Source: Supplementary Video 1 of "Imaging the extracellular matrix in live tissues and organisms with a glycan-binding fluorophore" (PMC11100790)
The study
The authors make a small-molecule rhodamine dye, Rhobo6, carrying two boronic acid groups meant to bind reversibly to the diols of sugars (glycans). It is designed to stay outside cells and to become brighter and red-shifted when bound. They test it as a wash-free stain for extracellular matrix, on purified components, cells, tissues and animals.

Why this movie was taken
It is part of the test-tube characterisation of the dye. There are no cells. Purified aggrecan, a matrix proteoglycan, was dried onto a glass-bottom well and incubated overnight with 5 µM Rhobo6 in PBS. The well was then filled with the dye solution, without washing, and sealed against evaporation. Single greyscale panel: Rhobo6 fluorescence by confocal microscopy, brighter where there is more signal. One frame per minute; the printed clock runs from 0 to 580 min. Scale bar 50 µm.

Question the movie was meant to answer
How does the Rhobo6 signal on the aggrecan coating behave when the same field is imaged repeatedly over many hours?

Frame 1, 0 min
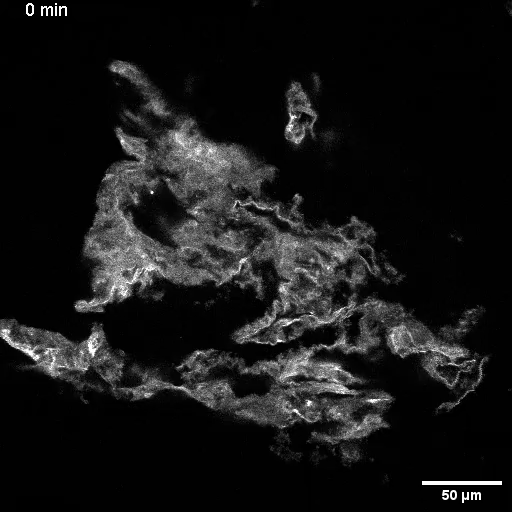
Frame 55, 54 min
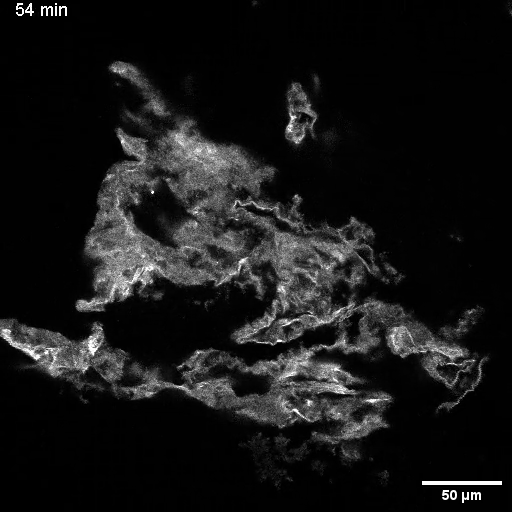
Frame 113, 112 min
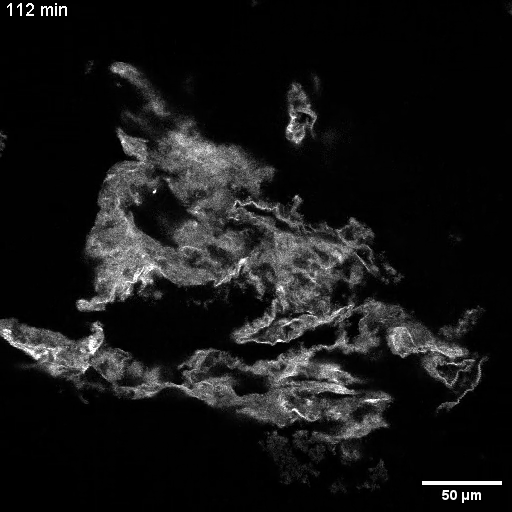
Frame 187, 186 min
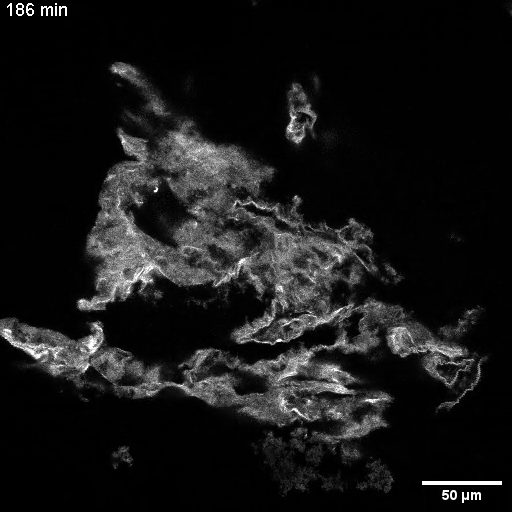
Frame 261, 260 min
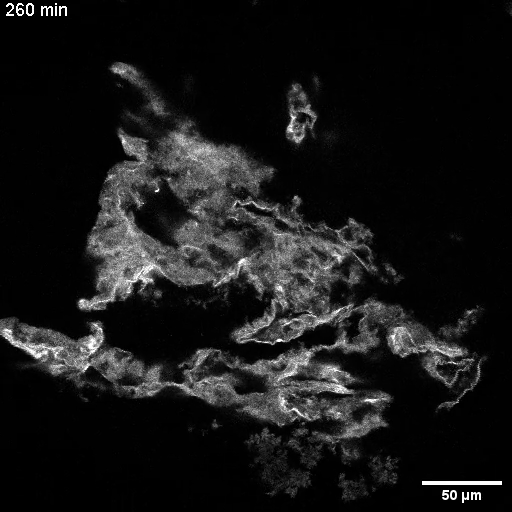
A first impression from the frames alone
Loose labelled aggregates accumulate and brighten for hours while the anchored sheets barely change. Seen: the few faint lacy patches under the lower sheet become a broad, brighter mass. The earlier notes put its area at roughly 500 to 2,700 square micrometres by 408 min, with nearly doubled brightness, against a few percent for the sheets. Established: without cells nothing can synthesise matrix. Inference: the two populations share dye and light, so a general rise in dye binding does not explain the difference. More material per optical volume is the simplest reading. Its source is unexplained: aggrecan shed from the coating elsewhere, settling from suspension, or slow co-aggregation of aggrecan with a dye carrying two boronic acids that might bridge chains. Repeated illumination could also promote local deposition. This matters for a wash-free stain, because new labelled material can appear without biological deposition.

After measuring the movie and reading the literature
Loose glowing flocs gather beside a stable coating
In one cell-free well, loose glowing flakes move through the liquid and a patch of them grows and brightens beside a dried aggrecan coating for hours while the coating itself barely changes, but why they grow is untested.

No control that would identify the flocs or the cause of their growth exists in this material: there is no z-stack, unexposed field, dye-free tagged aggrecan or single-boronate dye. What follows concerns one patch in one well.

The movie was made to show that Rhobo6 on aggrecan does not fade, and that holds: the anchored sheets change by +3% at 556 min and +5% at the last frame. A second, loose population behaves differently. The lacy patch under the lower sheet grows from 439 to 2,362 µm² by 408 min, then loses some area after about 500 min. Its mean rises 1.4-fold by 408 min and 1.6-fold by the end, so 'nearly doubled' is generous; its summed signal rises about ninefold.

Flocs are mobile. Twenty-five brief objects cross or appear elsewhere, 20 of them for a single frame. One floc enters at 14 min and at 20 min lies against the patch. Yet visible arrivals are not the whole story. A clear entrant is seen in 4 of the 10 largest rises, and 3 of those 4 persist. The most active third of time steps supplies only 9.5k of a 68.6k net gain. Brightening of already occupied pixels makes up about half of the net gain in 30-60 min steps and up to three quarters in 5-min steps. That went against my first reading, which gave arrivals the main part.

Simple instrument faults fit poorly: drift is at most 0.65 px, sharpness is flat, and background and saturation are flat. Two defocused blobs dim early and then stay level, so a small early refocus is possible. Settling into the single plane cannot be excluded.

The best reading is ordinary: loosened, dye-positive material, probably aggrecan from a dried and apparently unwashed coating, is caught at the sheet and then packs or settles. Slow flocculation is a live rival. Evidence that visiting flocs brighten with time is weak (p 0.09, n=25), and they do not get larger. Bridging by the dye is possible but untested; the one diboronate study opened saw negligible aggregation under different conditions. Aggregation with reshaping is a known behaviour of flocs in general.

The paper pictures the growing patch in Extended Data Fig. 3b but plots only sheet regions in 3c, and flocs are not mentioned in the searched text. The lesson is modest: in this unwashed well, a new fluorescent deposit appeared in focus without any cells to make it.

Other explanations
1. Slow flocculation in suspension or on the patch, ordinary or dye-assisted. For: large in-place gain. The hint that visiting flocs brighten with time did not survive stricter selection: all visitors rho 0.38, p 0.04, n=29; brief ones only rho 0.35, p 0.09, n=25. Visiting flocs also do not get larger (rho -0.34, p 0.09), against steady growth in suspension. Main cause about 0.25; dye bridging specifically about 0.1.
2. Material only entering the focal section. For: one plane; early dimming of defocused blobs; sheet texture correlation falls to 0.57-0.59. Against axial drift: sharpness flat, blobs flat after about 120-180 min while integrated patch signal rises a further 2.5-fold (38.8k at 186 to 96.2k). Axial drift as main cause about 0.1; settling into the plane about 0.3 as a contributor, overlapping the best reading.
3. General rise in dye binding. Against: sheets +3-5%, attached clump 30.5 to 32.2, isolated clump 45.5 to 41.3. A set of initially dim anchored pixels did rise 32.0 to 40.8; selection in a shifting sheet may explain it, but it is a result against perfect stability. As main cause 0.05; slow dye uptake specific to loose flocs not excluded, 0.1.
4. Light-driven deposition. Untested. Whole flocs enter the plane within 14 min, which shows light in this field is not needed for those flocs, but says nothing about later growth. About 0.05.
5. Dye precipitate. Identity untested; PBS panel in Fig. 2a looks empty but is another, 1 h sample. Extended Data Fig. 8 shows chemical purity of 95-96% over 72 h in 1:1 DMSO:PBS, not solubility in PBS. About 0.1.
6. Display artefact: under 0.02.

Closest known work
Nearest opened: PMC11100790, the source, with the same field and flat sheet traces; what is left as new is only measurement of the loose flocs it pictures but does not discuss. PMC12074998 (opened by keyword), published version, same claim, no floc discussion found.
PMC9889388 (opened by keyword): nearest known process; simulations in which flocs aggregate, break and restructure into more stable, often more compact forms in turbulence. Same kind: aggregation plus reshaping. Differs: sediment, turbulence, simulation; no glycan or dye.
PMC13086057 (opened by keyword): diboronic acids crosslink polyglycerols mainly within molecules, negligible aggregation, dilute at pH 9. Different polymer and conditions; no support for dye-made flocs.
PMC4080815 (opened by keyword): Sigma aggrecan on hyaluronan brushes; no relevant floc passage found.
PMC7497407 (abstract only): fluorescent boronate probes crosslink a designed PVA gel.
No report of floc build-up on an aggrecan coating under a boronate dye found in the searches made.

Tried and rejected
Corrected on checking: my first draft said that most net growth was moving material and that in-place brightening was minor. Subtracting vacated from newly covered pixels shows that about half or more of the net gain is in place. The draft's claim that later visitors are brighter was weakened (p 0.09 with strict selection). An intensity test of the small clump in the upper loop failed: area >60 went only 195 to 207 µm² because its box includes bright sheet, so that growth rests on the eye alone. Lateral drift, saturation, background and gross defocus do not explain the patch. Sheets change slowly in fine texture, fastest in the first 2 h, so they are stable in signal, not perfectly static. Visitor counts (3, 4, 2, 5, 9, 6 per 97 min) are too few for a rate. Turnover cannot tell lateral motion from axial motion.

